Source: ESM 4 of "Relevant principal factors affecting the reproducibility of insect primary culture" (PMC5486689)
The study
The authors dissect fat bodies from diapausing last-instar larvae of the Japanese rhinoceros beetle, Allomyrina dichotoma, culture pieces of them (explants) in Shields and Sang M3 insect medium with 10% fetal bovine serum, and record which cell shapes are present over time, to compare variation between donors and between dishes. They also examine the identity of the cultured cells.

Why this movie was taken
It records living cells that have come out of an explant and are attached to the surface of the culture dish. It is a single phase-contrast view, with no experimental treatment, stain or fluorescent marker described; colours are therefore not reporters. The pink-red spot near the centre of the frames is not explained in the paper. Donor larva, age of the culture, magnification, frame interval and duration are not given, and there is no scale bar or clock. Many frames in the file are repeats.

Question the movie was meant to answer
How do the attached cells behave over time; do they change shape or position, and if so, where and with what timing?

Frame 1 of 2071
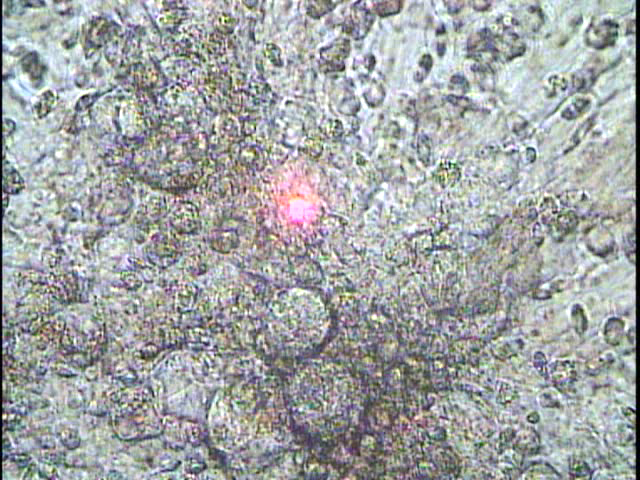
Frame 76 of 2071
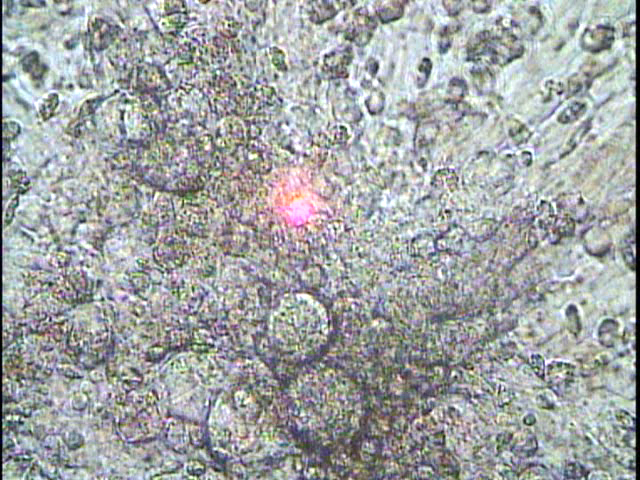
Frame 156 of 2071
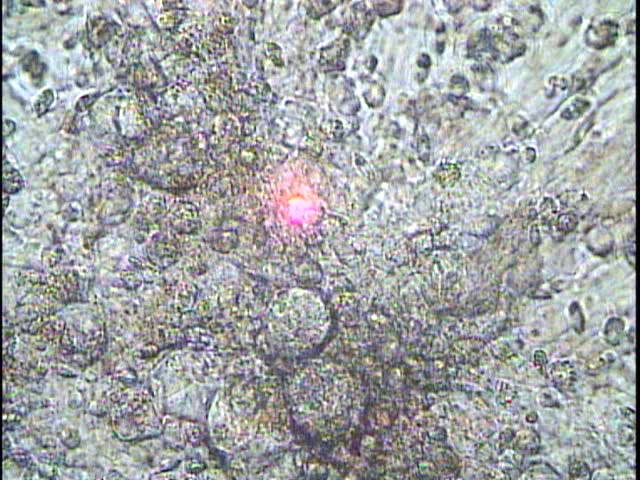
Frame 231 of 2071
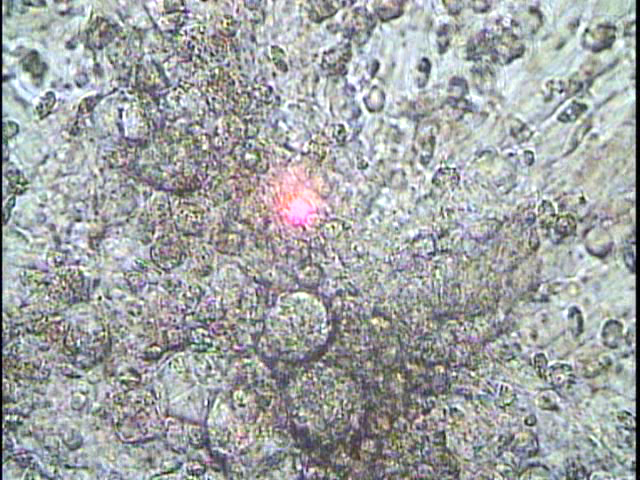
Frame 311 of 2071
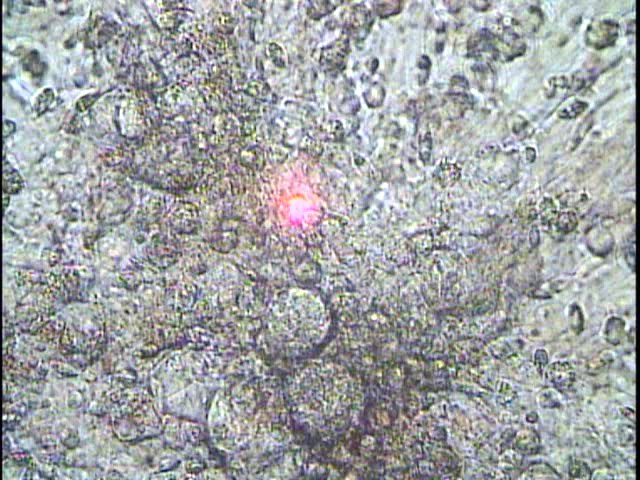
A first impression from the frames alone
The fat-body culture beats: fourteen near-identical, clock-like contractions of the whole layer. Seen: cells on both sides converge on the mass and recoil, with peaks near frames 65, 213, 361, 511, 661, 816, 973, 1125, 1281, 1430, 1585, 1733, 1885 and 2037. The mean interval is about 152 frames with a spread of about 3, roughly 2%, and the kymograph shows the same evenly spaced pulses with little change in reach. The background mentions no contractile tissue. Established: insect visceral and heart-associated muscle can beat myogenically. Inference: a carried-over fragment (dorsal vessel, alary, gut, Malpighian-tubule or gonad-sheath muscle), or muscle that matured in the dish, acts as an autonomous pacemaker. A non-muscle contractile network is less likely but not excluded. If such beating is common in these cultures, it is an uncontrolled source of differences between dishes and donors, which is the paper's topic.

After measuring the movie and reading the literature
Beetle fat-body culture twitches at regular intervals
In this one film, a sheet of cells grown from beetle-larva fat body is pulled together and let go fourteen times, about every 152 video frames; the paper already reports this as "rhythmical peristalsis", and leftover muscle is the likeliest but untested cause.

What makes this culture move is untested: no stain, drug, calcium image or empty-dish control exists. What is seen is clear, in one dish. All 14 of 14 listed pulses pull the left side right, the right side left and the top down, towards a dense mass at the lower edge, and 5 of 5 rest pairs show no such motion. The mean onset interval is 151.6 frames with a 2.3% spread; beat 12 is the weakest in timing because lamp changes precede it. Mean displacement peaks at 6.3 pixels, about a hundred times resting noise.

This is not stage motion or a looped clip. The best rigid shift leaves about 70% of the squared motion, no decoded frames are identical, and rest frames drift apart steadily.

One fixed spatial pattern carries 98.9% of the rise. Onset is near-simultaneous across the field in the eight beats measured. It is not exactly so: the mass leads both sides in 8 of 8 beats, by 0.03-0.57 frames. An injected delay of 0.25 frame per 100 pixels would have been detected from left to right, so a slower wave on that axis is unlikely; a faster one, or one hidden in the source, is not excluded. Release is uneven, latest beside and below the mass.

The likeliest cause is a scrap of spontaneously active muscle. The same first author concluded from silkworm transcripts that fat-body explants contained some myocytes, and cultured insect muscle contracts spontaneously and can move its neighbours. Against this, no striation was found, muscle transcripts fell in those cultures, and the uneven release is more than one simple tug. Muscle formed in the dish, or migrated cells contracting together, would also fit; a single dominant pattern does not separate an active coupled sheet from a passive one. Single-cell actomyosin waves of the fly kind fit poorly. The absolute rate is unknown; about 5 seconds per beat holds only if the file plays at 30 frames per second in real time.

The finding itself is already in the source paper, whose Discussion and movie caption call it "rhythmical peristalsis". Figures 1-4 do not measure it. What is left is modest: regularity, a convergence map and no left-to-right wave at onset, from one field. These sit more easily with a common twitch than with peristalsis sweeping the sheet, so they weaken, without refuting, the authors' step from this movie to smooth-muscle-like migrating cells. Phalloidin and muscle-myosin staining of a beating field would decide.

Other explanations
1. Muscle formed in the dish (about 20%, inside the 75%). For: Manduca embryonic cells form contracting myotubes. Against: those are embryonic, hormone-induced and irregular. Not excluded.

2. The migrated cells themselves contract, as a coupled sheet; the authors' view (about 17%). For: the authors call them mesoderm-like; coupled cells could also give one fixed pattern and late uneven release. Against: 14 of 14 beats converge on one place and some areas stretch. Not excluded.

3. Actomyosin waves as in Drosophila fat-body cells (about 5%). For: those cells show peristaltic contractile waves. Against: waves there run inside single non-adherent cells; here an attached sheet moves in one pattern.

4. Travelling wave across the field. Not supported left to right: the observed right-minus-left onset difference is under 1 frame, like the no-delay control (0.45-0.84), whereas an injected delay of only 0.25 frame per 100 px gives 1.3-2.2 frames and 1 frame per 100 px gives about 5. This control assumes successive decoded frames are distinct exposures. A faster wave, a wave on another axis, or a wave inside the hidden source is not excluded; the late release near the mass and its 8-of-8 slight lead allow it.

5. Stage, pump, focus, lamp or loop artefact (about 3%). Against: opposed motion in 14 of 14 beats, none in 5 of 5 rest pairs, near-steady pink spot, no identical frames. No empty-dish control exists.

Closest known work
PMC5486689 (source, opened) is nearest: same movie and phenomenon, named rhythmical peristalsis. Left over as new: only the interval statistics, the convergent motion map and the lack of a left-to-right wave at onset, from one dish.

PMC3321044 (opened at passages): same first author, silkworm fat-body culture; explants include some myocytes. Differs: other species; no beating in the passages read.

PMC3280324 (opened at passages): Manduca embryonic myotubes contract for over 2 months and move non-muscle neighbours. Differs: deliberate muscle culture, irregular contractions.

PMC3394766 (opened at passages): cultured inchworm dorsal vessel, 0.78 ± 0.19 Hz. Differs: whole organ, another order, faster if this film is real time.

PMC6113741 (opened at passages): Drosophila fat-body cells, actomyosin peristalsis. Differs: single swimming cells in pupae.

PMC7235380 (abstract; opened in a check but the search words gave no match): contractile activity of heart, oviduct and hindgut in two beetles. Differs: organ assays with neuropeptides.

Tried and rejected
Loop test: no identical decoded frames, rest frames drift apart. Rigid-shift test: fails. Wave test: a normalised 30%-rise measure made the mass lead by about 2-3 frames; an absolute threshold reduced this to 0.03-0.57 frames, though with the same sign in 8 of 8 beats. I treat most of the larger figure as rise shape and do not claim a wave. The same wave test does detect injected delays. Half-rise timing gave three isolated late blocks (13-21 frames) near x 410-450, y 240-280; I suspect tracking failure but did not prove it. Sarcomere test: no stable lattice, at a resolution where a real one could be missed. True frame interval: not recoverable. Passive versus active sheet: one dominant spatial pattern does not separate them.

